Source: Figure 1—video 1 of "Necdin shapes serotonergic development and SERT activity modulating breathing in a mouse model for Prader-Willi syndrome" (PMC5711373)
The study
The authors compare wild-type mice with mice lacking Necdin, a gene of the Prader-Willi syndrome region, and ask whether Necdin matters for the development and activity of 5-HT neurons and for breathing.

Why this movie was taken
It is the wild-type control for live imaging of young 5-HT neurons; a companion movie (video 2) shows Necdin-knockout tissue. It shows an organotypic slice culture of embryonic brainstem (thick coronal slice, 250 µm). Green is YFP made under control of the Pet1 promoter, an early marker of developing 5-HT neurons. Single panel, no labels, clock or scale bar. The caption says E12.5 and two-photon; the methods say E11.5 and an inverted confocal, with a frame every 10 min for up to 15 h. Which applies to this file, and the real time between its frames, is unsure; many frames are repeats.

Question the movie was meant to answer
Do the cell bodies of wild-type Pet-EYFP neurons move in the slice, and if so along what paths and how fast?

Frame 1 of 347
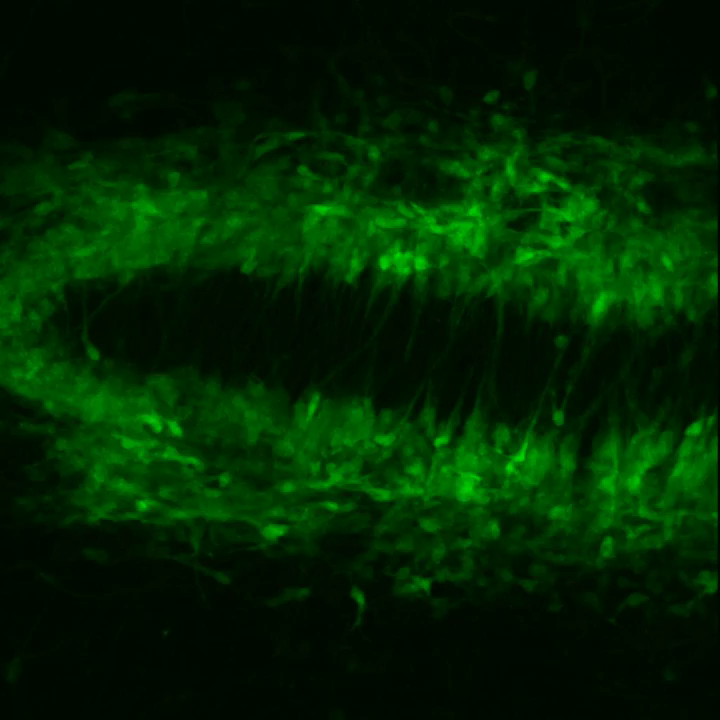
Newborn serotonin neurons are assembling into the raphe on both sides of the brainstem midline. Pet1 switches on as their precursors leave the cell cycle, so YFP marks young postmitotic neurons and fills their processes, while progenitors, radial glia and other neurons stay unlabelled. From other work, 5-HT precursors arise beside the floor plate and are thought to move largely by somal translocation: a bipolar cell anchors a leading process, and its nucleus and soma are pulled along it by the cytoskeleton. Necdin is intact here, so this slice sets the normal paths and speeds for comparison with the knockout.

At the start, the neurons already form two dense bands that meet at one end around a YFP-poor strip, probably the midline. Fine processes span that strip, so it is probably tissue rather than open ventricle, though whether they are leading processes, trailing processes or axons is unclear. A few small somata sit within it on thin processes, candidates for cells in transit. Along the outer margins, neurons are sparser, and many are spindle-shaped, some lying parallel to the band, which suggests that they have left the packed zone and reoriented. Shape only hints at migration; one frame cannot show which somata move.

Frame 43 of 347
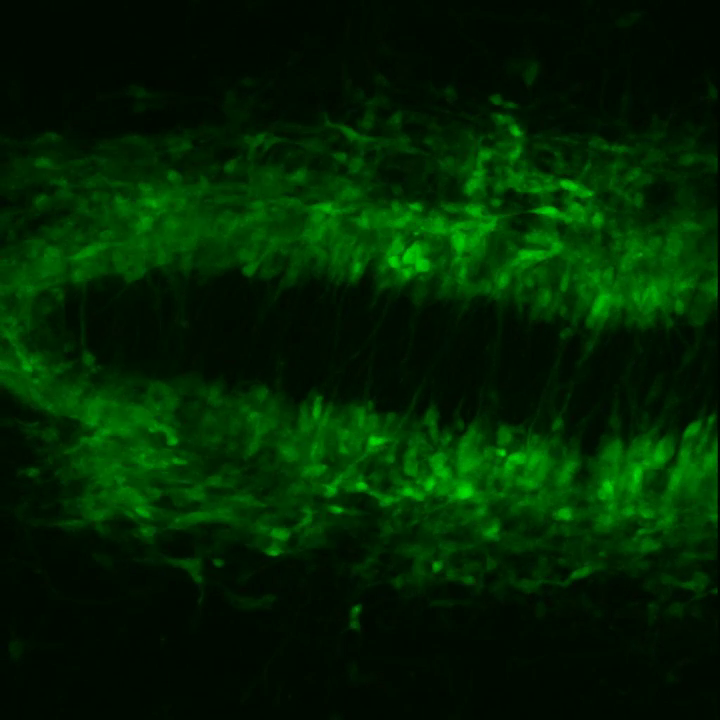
Individual neurons are already rearranging while the two bands nearly hold their places, so this is cell movement rather than drift of the whole slice. The clearest case lies at the outer edge of the band on the isolated neuron's side. There a neuron first sends a long, oblique process outward and along the band while its soma stays still; then the soma stretches and slides roughly one and a half to two soma lengths into that process. Process first, soma later is the order expected of somal translocation. Beyond the band, the isolated neuron first had an outward-pointing process, then became compact, and now sits slightly farther out, elongated again; its step is at most about a cell length. On the opposite margin, somata have lined up in an outward-reaching column, and a nearby spindle-shaped neuron now shows a long, thin process parallel to the band.

The packed inner zone moves less: a clustered group of bright somata reshuffles without leaving. In the midline strip, somata edge toward the nearer band by less than a cell length, and one fades. Many spanning processes also look fainter; retraction is possible, but bleaching or focus change could explain it. No speed can be given without the true frame interval.

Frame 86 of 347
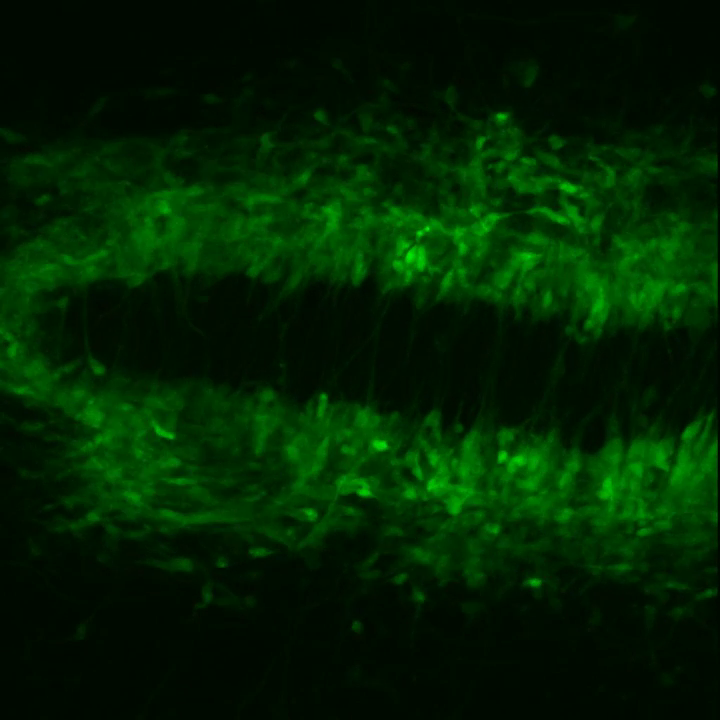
Somata at the outer margins keep advancing in steps, while the packed inner zones remain largely anchored. The neuron that had slid into its oblique process now follows that process along the band: its soma stretches around the bend, then becomes compact another two soma lengths or so away, and stops. This is a clear tangential step, with the route laid down by the process before the soma takes it. The isolated neuron beyond the band has gone from elongated to compact and sits about one soma length farther out, which strengthens the stretch-then-pull reading. On the same margin, a neuron that extended an outward process now has its soma near where that process pointed, and another has just pushed out a new outward process about two soma lengths long. Wild-type paths therefore include both outward and tangential routes.

Movement is uneven. The spindle-shaped neuron on the opposite margin keeps its long process but barely shifts, while the column beside it loosens, and the bright inner cluster holds its place. In the midline strip, the soma near the closed end moves about one soma length and now lies at the band edge, still attached to its spanning process; another sinks into the nearer band. Several fine spanning processes persist, so wholesale retraction is unlikely.

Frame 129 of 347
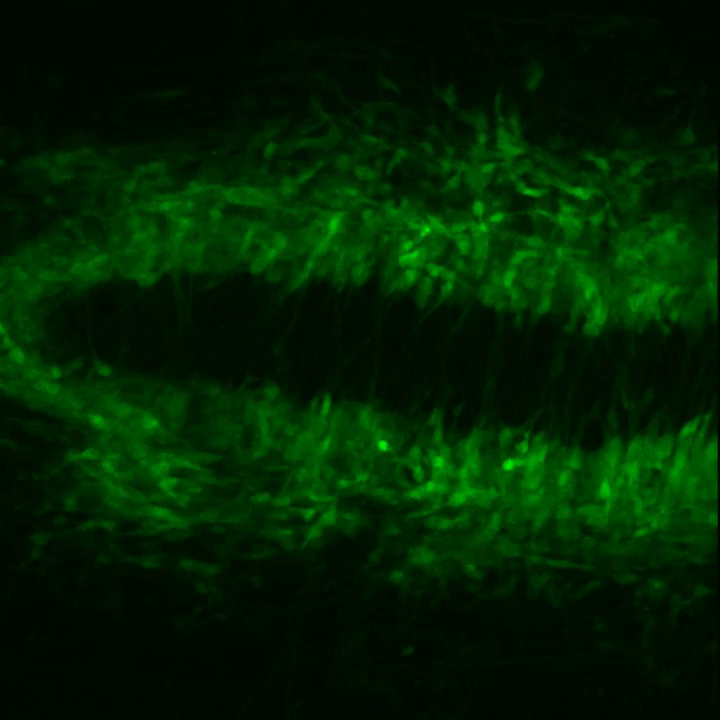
One neuron now makes a textbook outward translocation on the isolated neuron's side. It had already sent a leading process away from the band. The process lengthens a little while the soma eases away from the band edge; the soma then elongates, runs down the process and ends compact almost exactly where the process tip had been, nearly three soma lengths from its start. Most of that distance is covered in a short burst. A tip that holds while the soma arrives fits an anchored leading process with cytoskeletal pulling, although neither force nor adhesion is reported here. The isolated neuron itself moves little and fades near its place, perhaps by leaving focus.

On the margin with the outward-reaching column, the loosened group has drawn out again, and several neurons point slender processes away from the band with little soma displacement yet. Near the closed end of the opposite band, more spindle-shaped neurons lie side by side along the band's length, consistent with a shared tangential guide such as axons, though none is visible.

The bright inner cluster has loosened without its somata leaving, and elongated neurons beside it taper into the strip. The strip soma near the closed end stays at the band edge. Two very bright neurons in that band are now small and round and barely move; they may be pausing or dying.

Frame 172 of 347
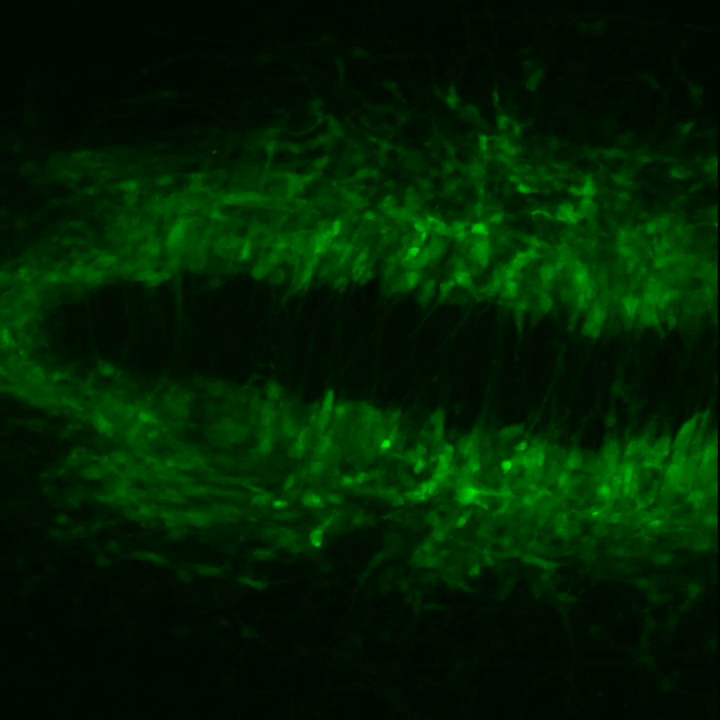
Outward somal translocation recurs, but in a shorter step. On the side holding the two round bright neurons, a neuron at the band's outer edge stays drawn out as an oblique spindle for most of the interval. Its cell body then becomes compact at the outer end, with a process still trailing toward the band. A long extended phase followed by a quick shift of the soma fits cytoskeletal pulling into an already anchored leading process, although the net advance is only about one cell length. The neuron that ran far out in the previous interval now barely moves and grows faint, so a long run can be followed by a pause. Farther along the same margin, another neuron pushes a tapering process about two soma lengths outward while its soma remains at the band edge.

Nearby spindle-shaped neurons remain parallel to the band, so the outward and tangential routes still coexist. On the opposite margin, the column keeps slender outward processes with little soma gain, while neighbouring neurons change from lying along the band to a more upright group.

The inner zones stay anchored, with tapered cells and fine processes still reaching into the strip. The soma near the strip's closed end stays at the band edge. The two round neurons remain almost stationary without visible fragmentation, so pausing and dying both remain possible.

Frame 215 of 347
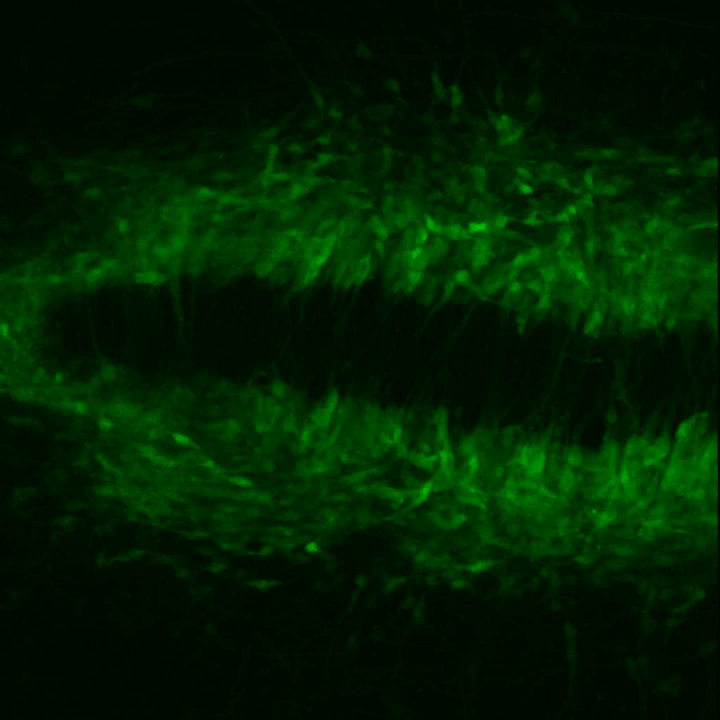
Outlying neurons now move along both routes, while the oblique neuron that stepped outward in the previous interval stalls. Farther along its margin, the neuron with the tapering process draws its soma clear of the band by about one soma length. It then holds there while its leading process lengthens to more than two soma lengths, the extended phase that precedes a soma shift elsewhere in this slice. Two other outlying neurons run obliquely, outward and along the band, each by about two soma lengths; one then fades and the other joins a small group. The stalled neuron loses its visible trailing process early, rounds up and barely advances, so its trailing end was probably withdrawn.

Within the band toward the closed end, two spindle-shaped neurons lie one behind the other on an oblique line joined by a fine process, which supports a shared guide, perhaps an axon or one neuron's leading process. In the opposite inner cluster, a bright soma flattens along the band and draws out a process. At the band's inner edge, a compact soma forms with a process running along that edge. Farther out, the column has dispersed, leaving upright spindles.

The two round neurons fade during the first half of the interval, without visible fragments. Death remains possible, but so does movement out of focus. The strip keeps some fine spanning processes.

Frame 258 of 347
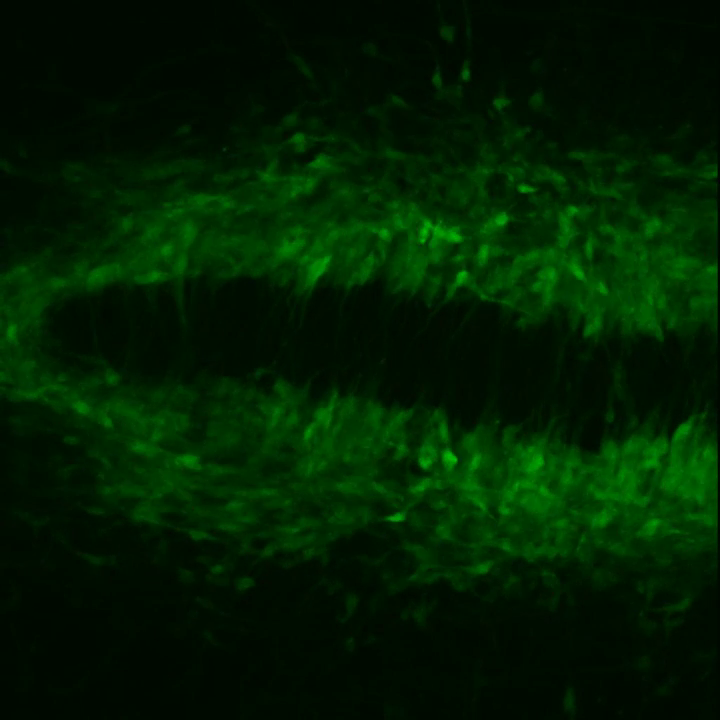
Outward migration produces its longest runs so far, on both sides. On the column's margin, a bright neuron leaves its cluster, stretches along an oblique outward process and reaches two neighbouring neurons. One soma then leaps on beyond them, so the path from cluster to new position spans about five soma lengths. The bright neuron probably overtook its neighbour, but the two touch briefly, so an exchange of identity cannot be excluded. The nearer neighbour gains about one soma length and sends a thin process several soma lengths outward.

On the opposite side, the neuron with the long leading process advances about three to four soma lengths away from the midline. It moves in two bursts and stops where its process tip had been, ending shorter and more compact, as expected if the soma is pulled along faster than the process extends. Nearer the band, an oblique neuron slides outward by about one cell length. Similar outward lines suggest a common guide, but early 5-HT neurons are reported to translocate without radial glia, with glial guidance suggested only later (PMC5623013), and no scaffold is labelled here.

The tandem pair fades, so a lasting shared guide is less certain. Two rounded somata appear side by side in the inner band; division is unlikely in postmitotic neurons, so process withdrawal or entry into focus fits better. The inner zones stay anchored.

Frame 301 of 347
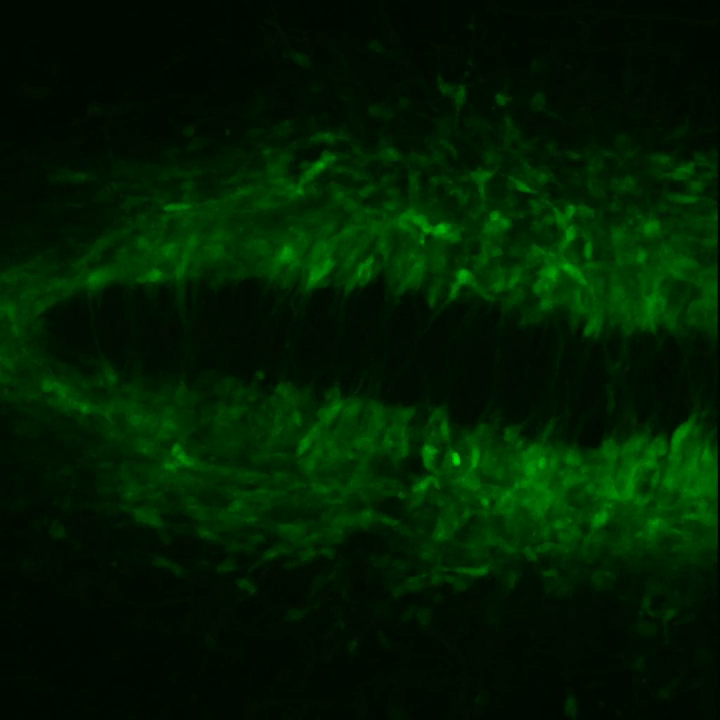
A neuron now makes a long, continuous run along the tangential route. Beyond the band on the side of the paired rounded somata, a faint compact cell becomes a spindle, extends a thin leading process and travels about four to five soma lengths parallel to the band, away from the closed end, to the edge of a small group. Its process bends before its soma turns, so the process probably sets the route. On this side the isolated neuron that ran outward before is nearly stationary.

Outward migration proves intermittent and partly reversible on the opposite margin. The soma farthest from the band advances another one to two soma lengths and disappears at the field edge. Behind it, one neighbour's long outward process thins into separate beads; its soma then drops back about one soma length in a single abrupt step and stays there. It probably lost anchorage, although movement in depth could contribute. The other neighbour leans toward it with little net change.

The compact soma at the inner edge of that band keeps its place while its long process along the edge shortens steadily, so process retraction need not pull the soma forward. Farther out, an oblique spindle elongates.

Of the two rounded somata in the opposite inner band, one shrinks to a small, bright body. This makes death more plausible, though no fragments appear. Several spanning processes remain.

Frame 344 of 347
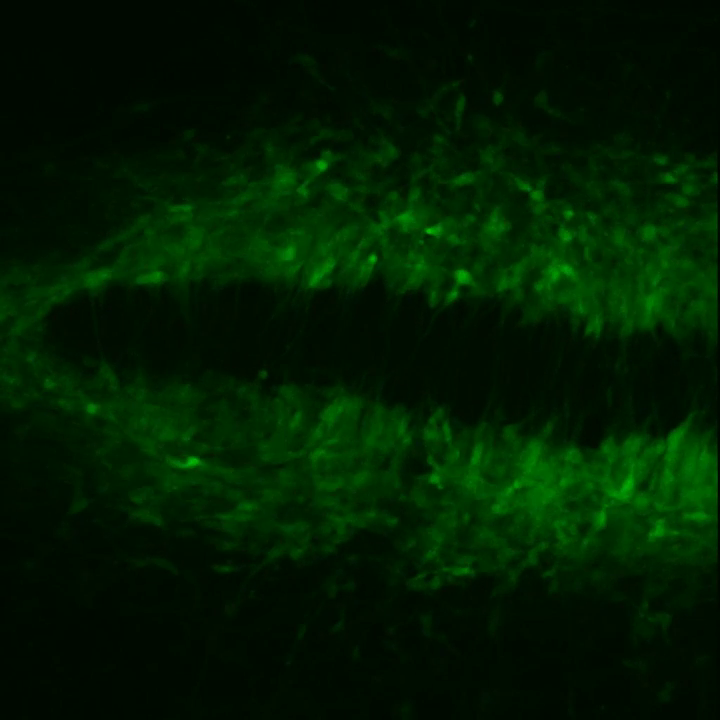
Outward steps continue to the end of the movie. The neuron that ran along the band joins a small group, and one member of that group then sends out a long outward process; its soma elongates into it and ends compact more than one soma length farther out. It may be the same neuron changing from the tangential to the outward route, but the cells touch, so this is not certain. Toward the closed end on the same side, another neuron slides out of the band by about two soma lengths with a process trailing behind, while a compact soma beside it shrinks to a remnant. The neuron that earlier ran outward alone moves again and leaves the field. On the column's side, an oblique spindle shortens to a compact soma at its outer end, and another neuron stretches along the band with little displacement.

The column's remaining neurons become slender again but gain no outward ground. The inner-edge soma stays anchored with a short process. In the opposite inner band, the small bright body dwindles until barely visible, consistent with death or movement out of focus.

Overall, wild-type somata follow outward and tangential paths intermittently, often by one or two soma lengths and in the longest runs by about four to five, while the inner zones largely hold. Absolute speed remains undetermined without a confirmed interval and scale.

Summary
Newborn wild-type 5-HT neurons, marked by Pet1-driven YFP, are settling into raphe bands on both sides of the probable midline. Two dense bands are already present at frame 1, and neurons at their outer margins keep rearranging. The clearest steps follow one order: a leading process extends, the soma waits, then it stretches and moves quickly into the process. This fits somal translocation, with the cytoskeleton probably pulling the soma toward an anchored process. One neuron slides along the band this way in frames 35–73, and another runs nearly three soma lengths outward in frames 99–129, stopping where its process tip had been. Outward runs of about three to four soma lengths, and probably five in a bright neuron on the other side, follow in frames 215–258. In frames 258–313 a neuron travels about five soma lengths along the band, while elsewhere one soma drops back abruptly. Outward steps continue to frame 344. The inner zones mostly stay anchored, although tissue near the closed end creeps by about one soma length along the band over the movie, and the outer zone there loses far more signal than the middle, through cell departure or loss of focus.

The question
Largely answered for movement and paths, not for absolute speed. Somata of wild-type Pet1-YFP neurons do move in the slice. Some go outward (frames 99–129, 163–258 and 318–344) and others along the band (frames 35–73 and 258–313), in bursts separated by pauses and occasionally reversing (frames 292–296). Steps are often one to two soma lengths; the longest runs reach about four to five, and the fastest steps cover nearly one soma length between successive distinct images. The 347 frames hold only 81 distinct images. If these are 10 min apart, the movie spans about 13 h, which matches the methods' "up to 15 h", and the longest tangential run covers about five soma lengths in some two and a half hours. That interval is inferred, and there is no scale bar, so no speed in micrometres can be given. The packed inner zones hide most individual paths, and cells enter and leave focus. Nor can this movie alone show a Necdin effect.

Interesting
1. An outlying neuron's long outward process breaks into beads, and its soma then drops back about one soma length in one step (frames 270–296) and stays there. Lost anchorage could let somata recoil, meaning that net migration depends on stable adhesion. Confidence is moderate, because depth movement could mimic this. Three-dimensional tracking, laser cutting of leading processes and adhesion blockade would test it.

2. An inner-edge soma stays put while its long process shortens (frames 258–344), so retraction and soma pulling can be uncoupled. This may be pruning or exploration. Confidence is moderate for the shortening and low for its purpose. Sparse membrane labelling with a centrosome or actin reporter could separate these.

3. Fine processes span the midline strip throughout, and somata in the strip shift to the nearer band edge early (frames 1–86). The processes may be retained migratory attachments or crossing axons that link the two sides. Confidence is high that they persist as a population and low on identity. Axon and radial-glia markers, with single-cell tracing, would distinguish these.

4. A neuron runs along the band to a small group, and a cell of that group then steps outward (frames 258–344). One neuron may switch routes by growing a new leading process. Confidence is high for the run and low that it is the same cell that turns. Early 5-HT neurons are reported to translocate without radial glia (PMC5623013), so the guide is open; sparse labelling plus axon and glial markers would show it.

